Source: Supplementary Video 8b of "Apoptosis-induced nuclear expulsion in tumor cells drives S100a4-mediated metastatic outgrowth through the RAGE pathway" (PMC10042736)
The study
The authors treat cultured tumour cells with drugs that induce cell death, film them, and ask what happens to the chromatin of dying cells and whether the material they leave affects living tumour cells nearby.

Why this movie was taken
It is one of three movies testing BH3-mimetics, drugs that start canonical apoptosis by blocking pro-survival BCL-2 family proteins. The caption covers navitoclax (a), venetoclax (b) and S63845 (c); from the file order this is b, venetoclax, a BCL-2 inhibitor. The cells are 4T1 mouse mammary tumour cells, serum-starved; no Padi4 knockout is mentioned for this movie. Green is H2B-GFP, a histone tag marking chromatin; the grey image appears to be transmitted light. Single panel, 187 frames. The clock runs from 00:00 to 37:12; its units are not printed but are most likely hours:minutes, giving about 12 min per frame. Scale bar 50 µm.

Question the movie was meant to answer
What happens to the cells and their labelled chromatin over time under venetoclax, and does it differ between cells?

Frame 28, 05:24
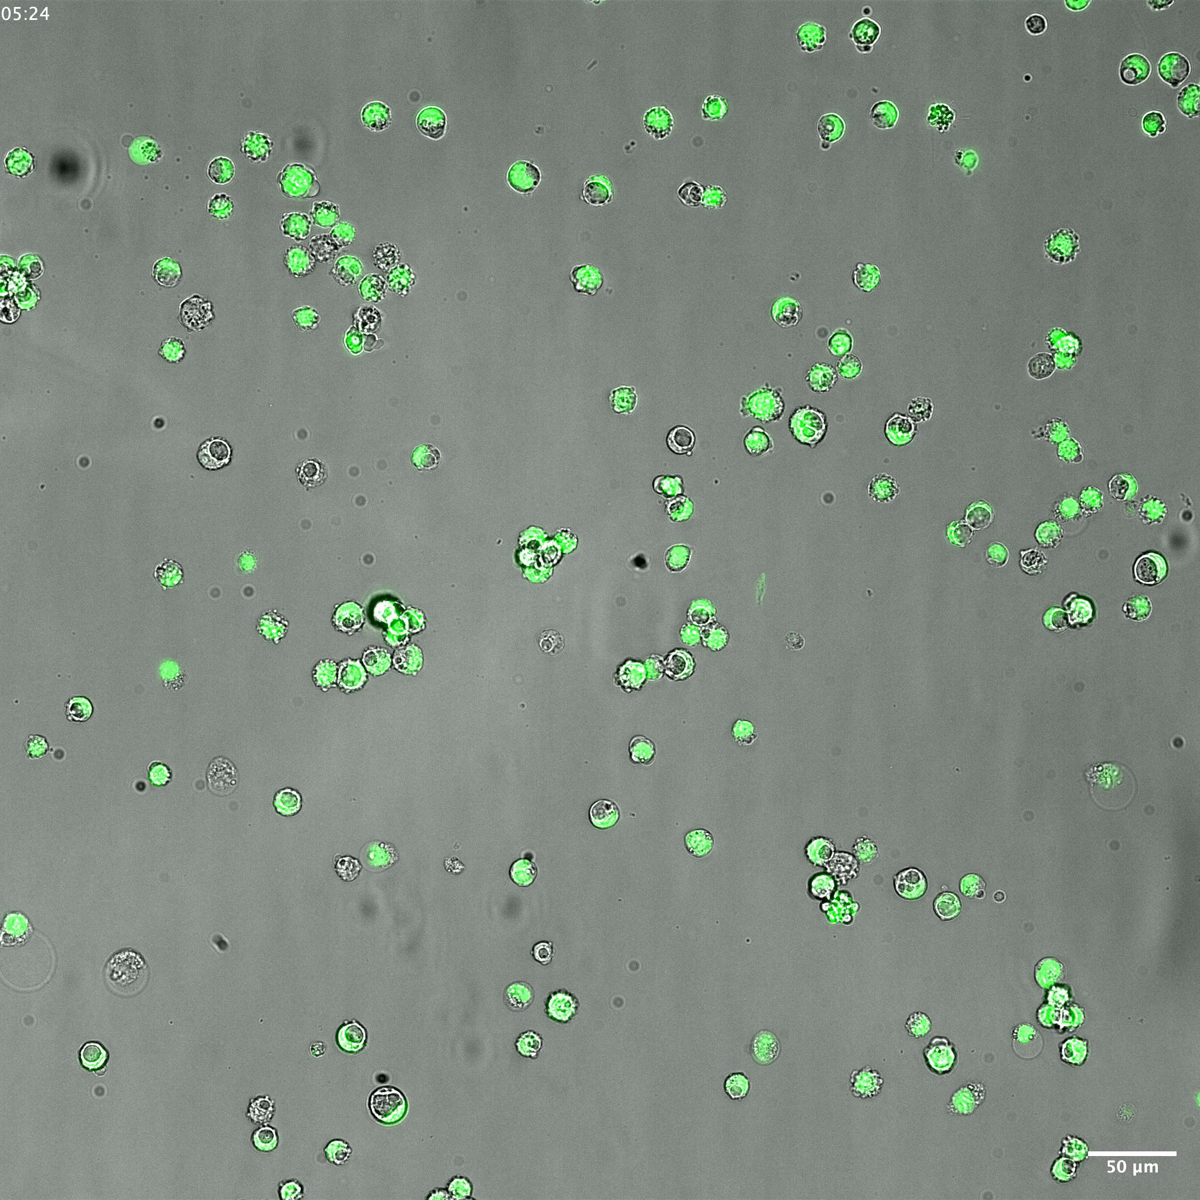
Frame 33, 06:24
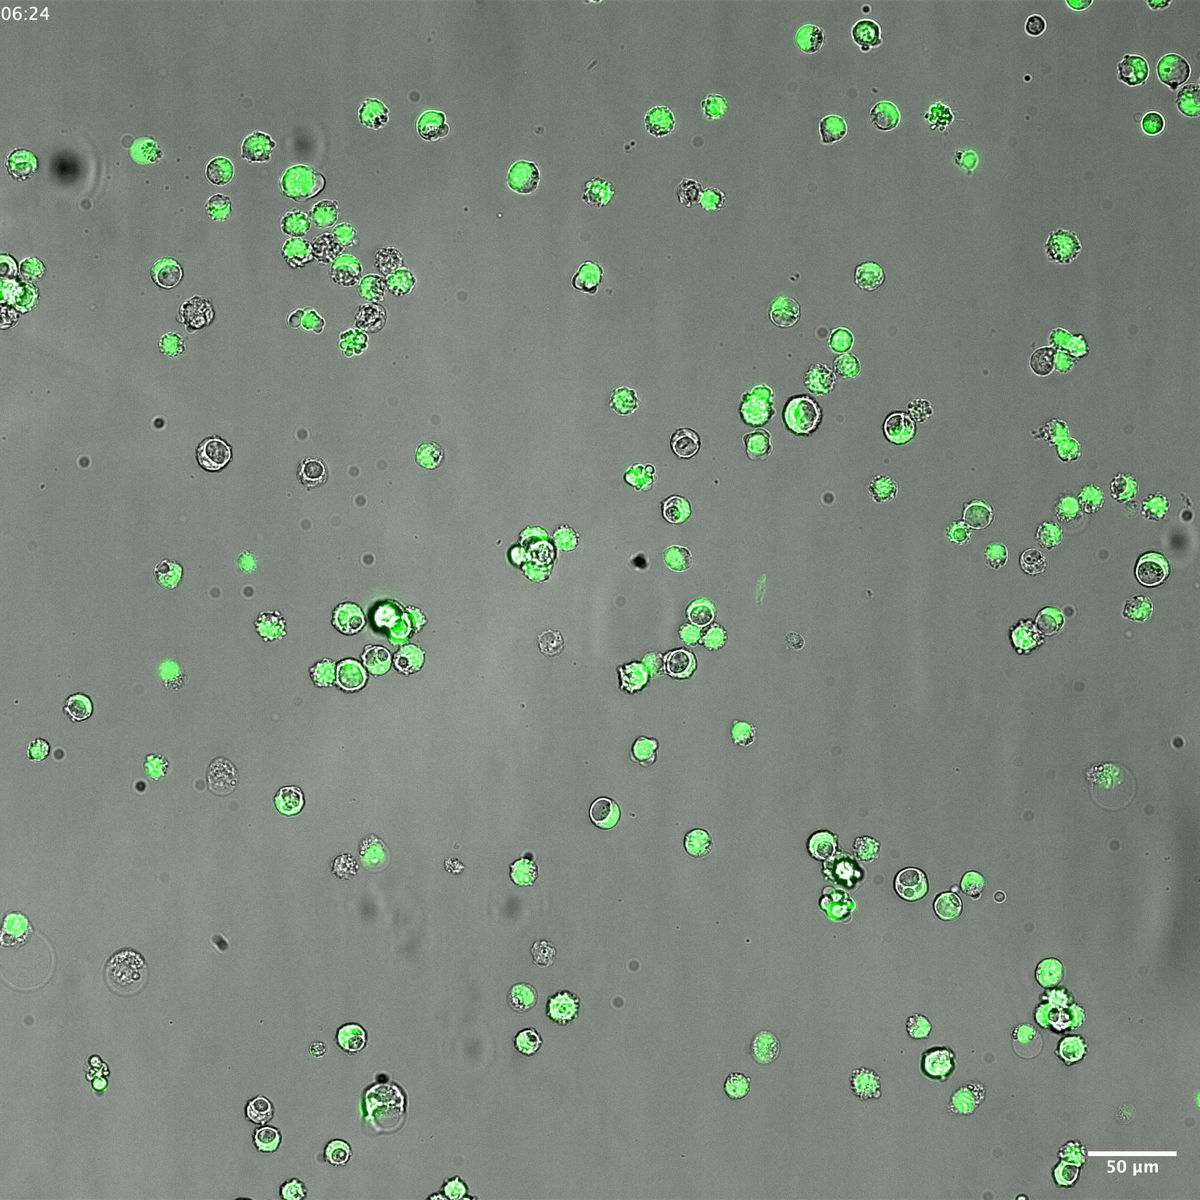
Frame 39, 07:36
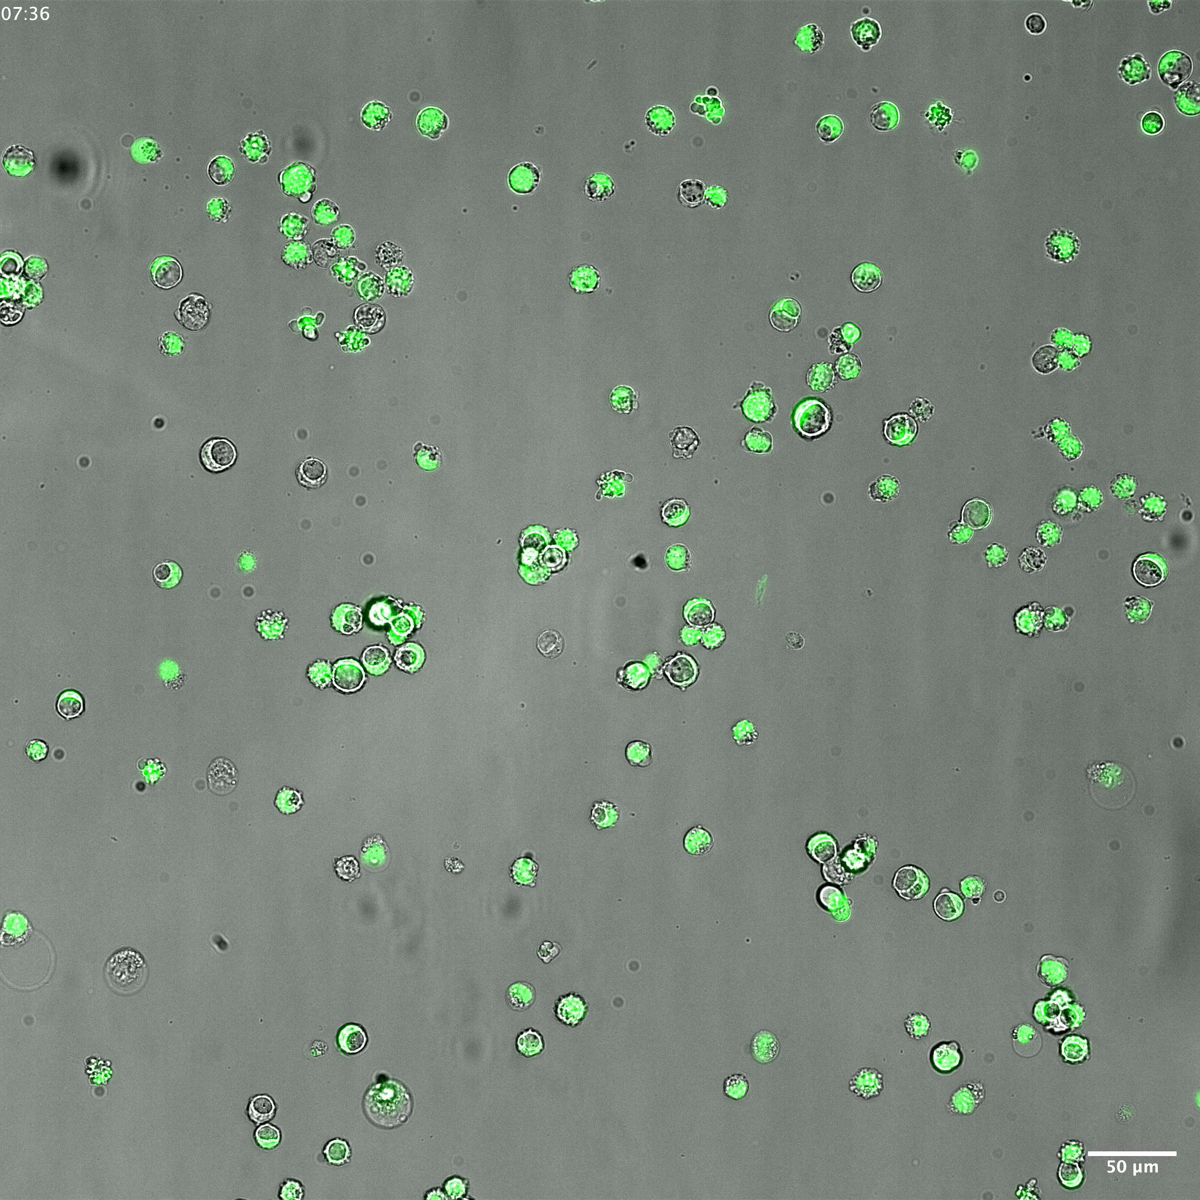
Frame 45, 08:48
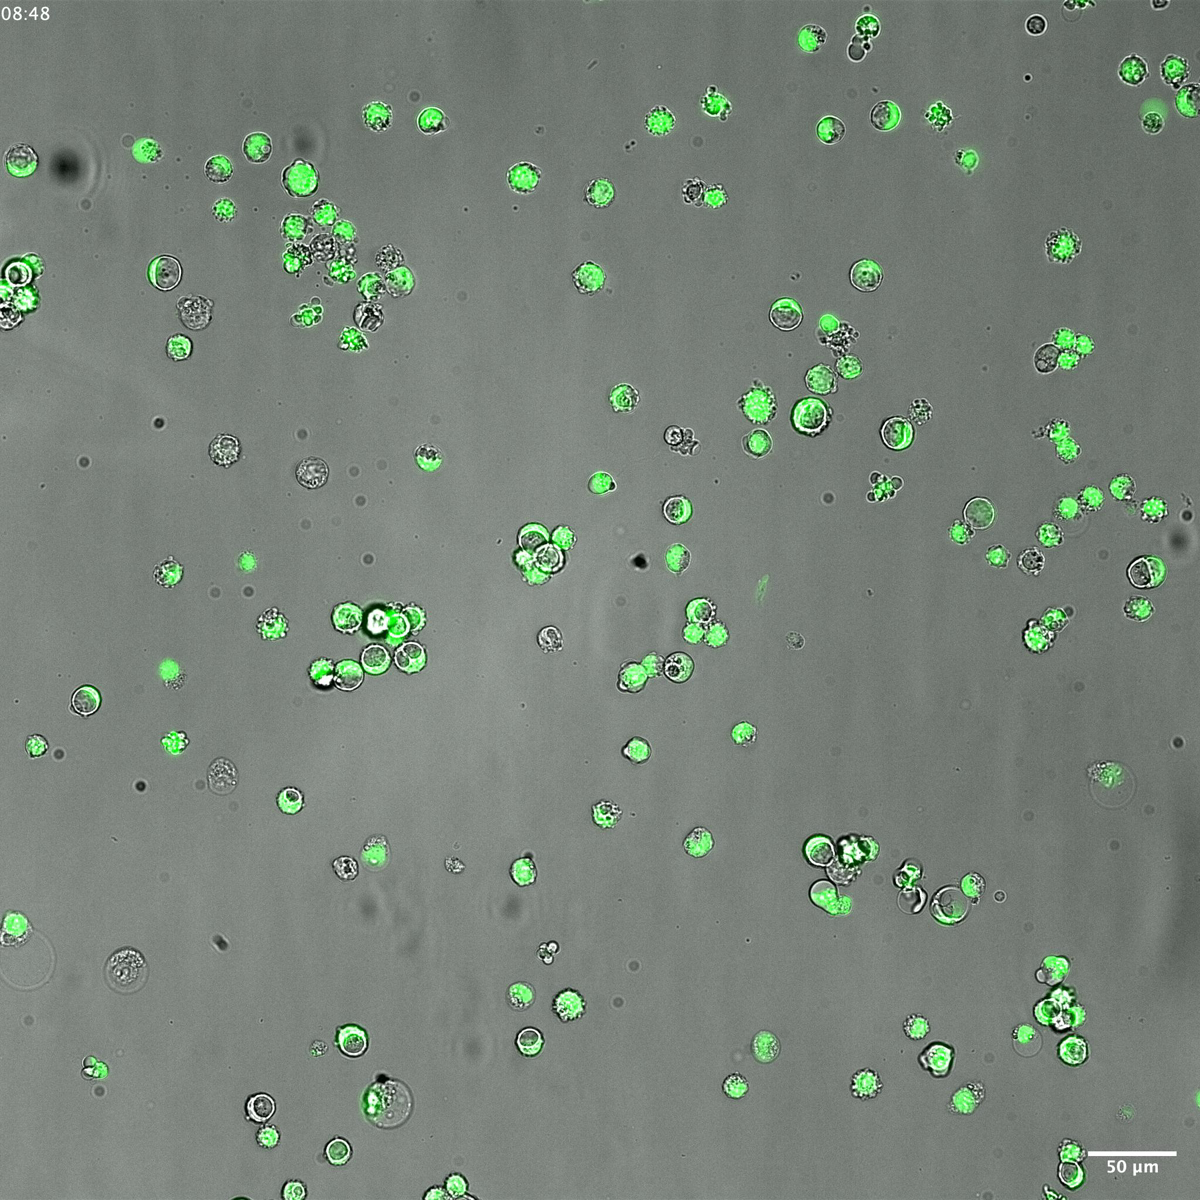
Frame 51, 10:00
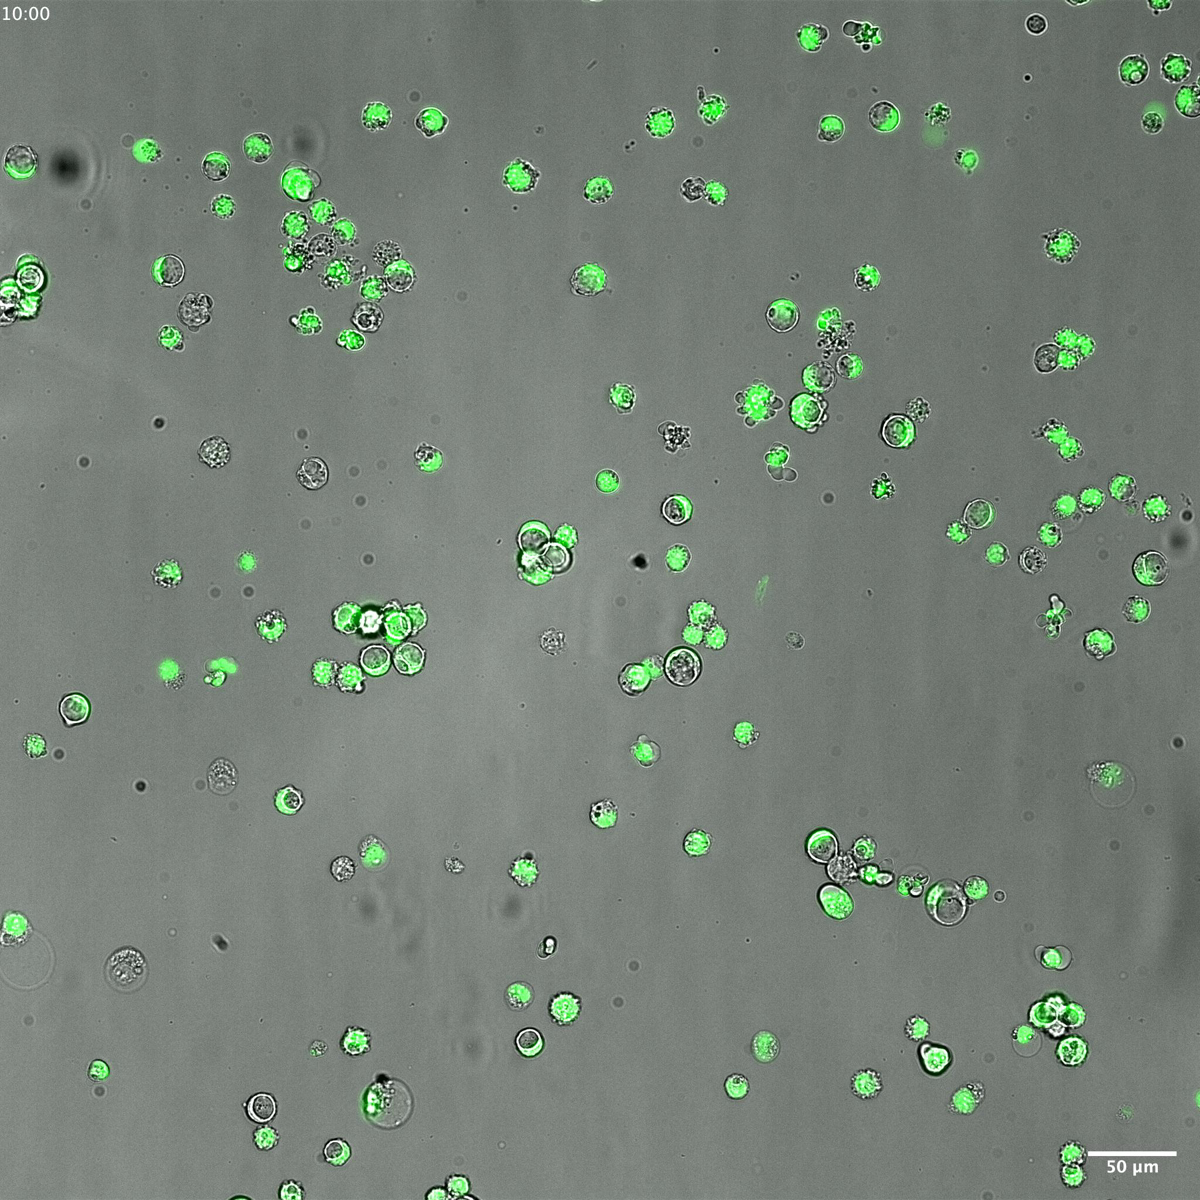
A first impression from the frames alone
A long quiet, smooth interval lies between apoptotic-like budding and sudden chromatin spread. Seen: cells bud, draw the buds in, stay smooth and refractile for about one to nine hours, then turn granular within one or two frames, usually with H2B-GFP filling a balloon or cloud. The delay varies widely but the final step is always abrupt. Known: apoptotic cells without phagocytes end in secondary necrosis, sometimes through gasdermin E or NINJ1. Less expected is the full retraction of buds and the long stable plateau, which look like recovery. Inference: a slow hidden process (ATP decline, ion load, pore-protein cleavage, or calcium entry activating Padi4) reaches a threshold, and one trigger opens plasma membrane and nucleus almost together. Anyone scoring death by shape at one time point would call plateau cells viable.

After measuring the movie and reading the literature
Some dying cells smooth out, then burst
In 16 timed dying tumour cells, violent budding gave way to a small smooth sphere lasting about one to twelve hours before the cell turned granular, and in at least five of them the chromatin label spread out in the same 12-minute frame.

What cannot be tested comes first: this film has no membrane dye, caspase, ATP or calcium readout, so the cause of the delay, and whether the membrane is sealed meanwhile, remain unknown.

What is seen is clear in isolated cells. Under venetoclax some 4T1 cells bud vigorously, then the buds fuse back into a small, bright-edged sphere. The corner cell buds from about frame 14, is smooth by 30, stays so until 43, and by 44 has lost its bright rim and shed a green cloud. The rosette cell is smooth from 92 to 115. After displaying every tracked object I picked 20 cells with this sequence and timed 16. The interval runs from about 1 to 12.6 h, median near 4 h. Because the cells were picked by eye, this is not a frequency.

The end is partly measurable. In 5 of 11 tested cells the loss of contrast and the rise in green area fall within one 12-min frame; a sixth fits weakly. The others do not support a universal coupled event: two lost contrast without a cloud at that step, one had steps three frames apart, one was unlabelled with a drop below noise, one was masked by a passing cell. Four of the 20 ended gradually or ambiguously. Plateau contrast drifts in some cells, and size is mostly flat or falling but rose slightly in one. None of the 20 returned to knobbly life, a result weakened by selection. Other cells went from buds to lysis without a smooth stage seen, so it is not obligatory. A separate swollen, vacuolated smooth state does revert.

The sequence recurs in about 6 of 69 displayed tracks under navitoclax and clearly in 1 of 69 under S63845. The knockout navitoclax film is green only. In the knockout Raptinal film I could not score the plateau; by eye, granular cells lie beside clear balloons with mostly compact chromatin, which suggests, without proving, that rupture and spread are separable.

The best explanation is late apoptosis ending in secondary necrosis. A shrunken stage after blebbing stops is in print (PMC2363987, abstract only); the nearest paper I opened on the final step describes a sublytic phase before dye entry (PMC8720079). The source authors argue that expulsion itself is not secondary necrosis. Their text has apoptotic bodies preceding expulsion, and their single-cell examples show only a brief condensation dip. What is left is a timing detail, seen in selected cells: a smooth cell at one moment may be reversibly vacuolated or hours from bursting.

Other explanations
1. One trigger opens membrane and nucleus together: fits 5 of 11 clearly and 1 weakly, but #66 and #65 lost contrast without spread; in the Padi4-KO Raptinal movie granular cells sit beside clear balloons with mostly compact chromatin (by eye, not counted; one green cloud was also seen there). About 0.15 as a general rule.
2. Slow swelling to a limit: diameter mostly flat or falling, rising only in #56; late sudden ion entry not excluded. About 0.1.
3. Recovery then fresh death: 0 of 20 spheres resumed knobbly activity, but cells were selected with outcome visible. About 0.05.
4. Different cells drifting into place: excluded in isolated cells such as #71 and #42; a real hazard in crowded ones (#39, #65, #106). About 0.05 for the main set.
5. Confusion with another smooth state, a swollen cell with a pale vacuole and green crescent, which does revert to knobbly (#47, #57, #73, #89, #94, #114) and occurs without prior budding. Distinct when tracked, not always distinct at one time point.
6. Already permeable but still refractile during the plateau: untested, needs dye.

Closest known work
Nearest opened: PMC10042736 (source, passages and figures): same cells, apoptosis then chromatin expansion; no smooth interval described where I looked. PMC8720079 (opened by passages): apoptosis-driven secondary necrosis with a GSDME-modulated sublytic phase before dye entry; same two-step idea, but dextran/flow assays in L929 cells and no bud retraction in the passages read.
Nearest by morphology, not opened: PMC2363987 (abstract opening): blebbing, then a late stage in which cells had ceased blebbing and were drastically shrunk; whether timed lysis follows was not checked.
Abstracts only: PMC5216131 (DFNA5/GSDME secondary necrosis), PMC12697764 (GSDME-independent secondary necrosis), PMC12401683 (NINJ1 rupture after apoptosis), PMC4649531 (caspase-dependent necrosis with nucleosome release).
Left as possibly new: per-cell lengths of the post-budding sphere in H2B-GFP 4T1 cells under venetoclax, and its mixed chromatin outcome.

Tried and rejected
Automatic outline solidity did not separate buds from spheres, so plateau starts are by eye. Step tests were not applied to #23, #39 and #108 (gradual or noisy traces). Automatic green steps were false in #65 and #106; #79's contrast step marks entry to the sphere rather than its end. Checks gave no usable result. Tracks in the Padi4-KO Raptinal movie failed. Tests needed but impossible here: dye entry, caspase, calcium, ATP, gasdermin E/NINJ1/Padi4 loss under venetoclax. A frequency or survival statistic over all cells was not attempted because clusters break tracks.

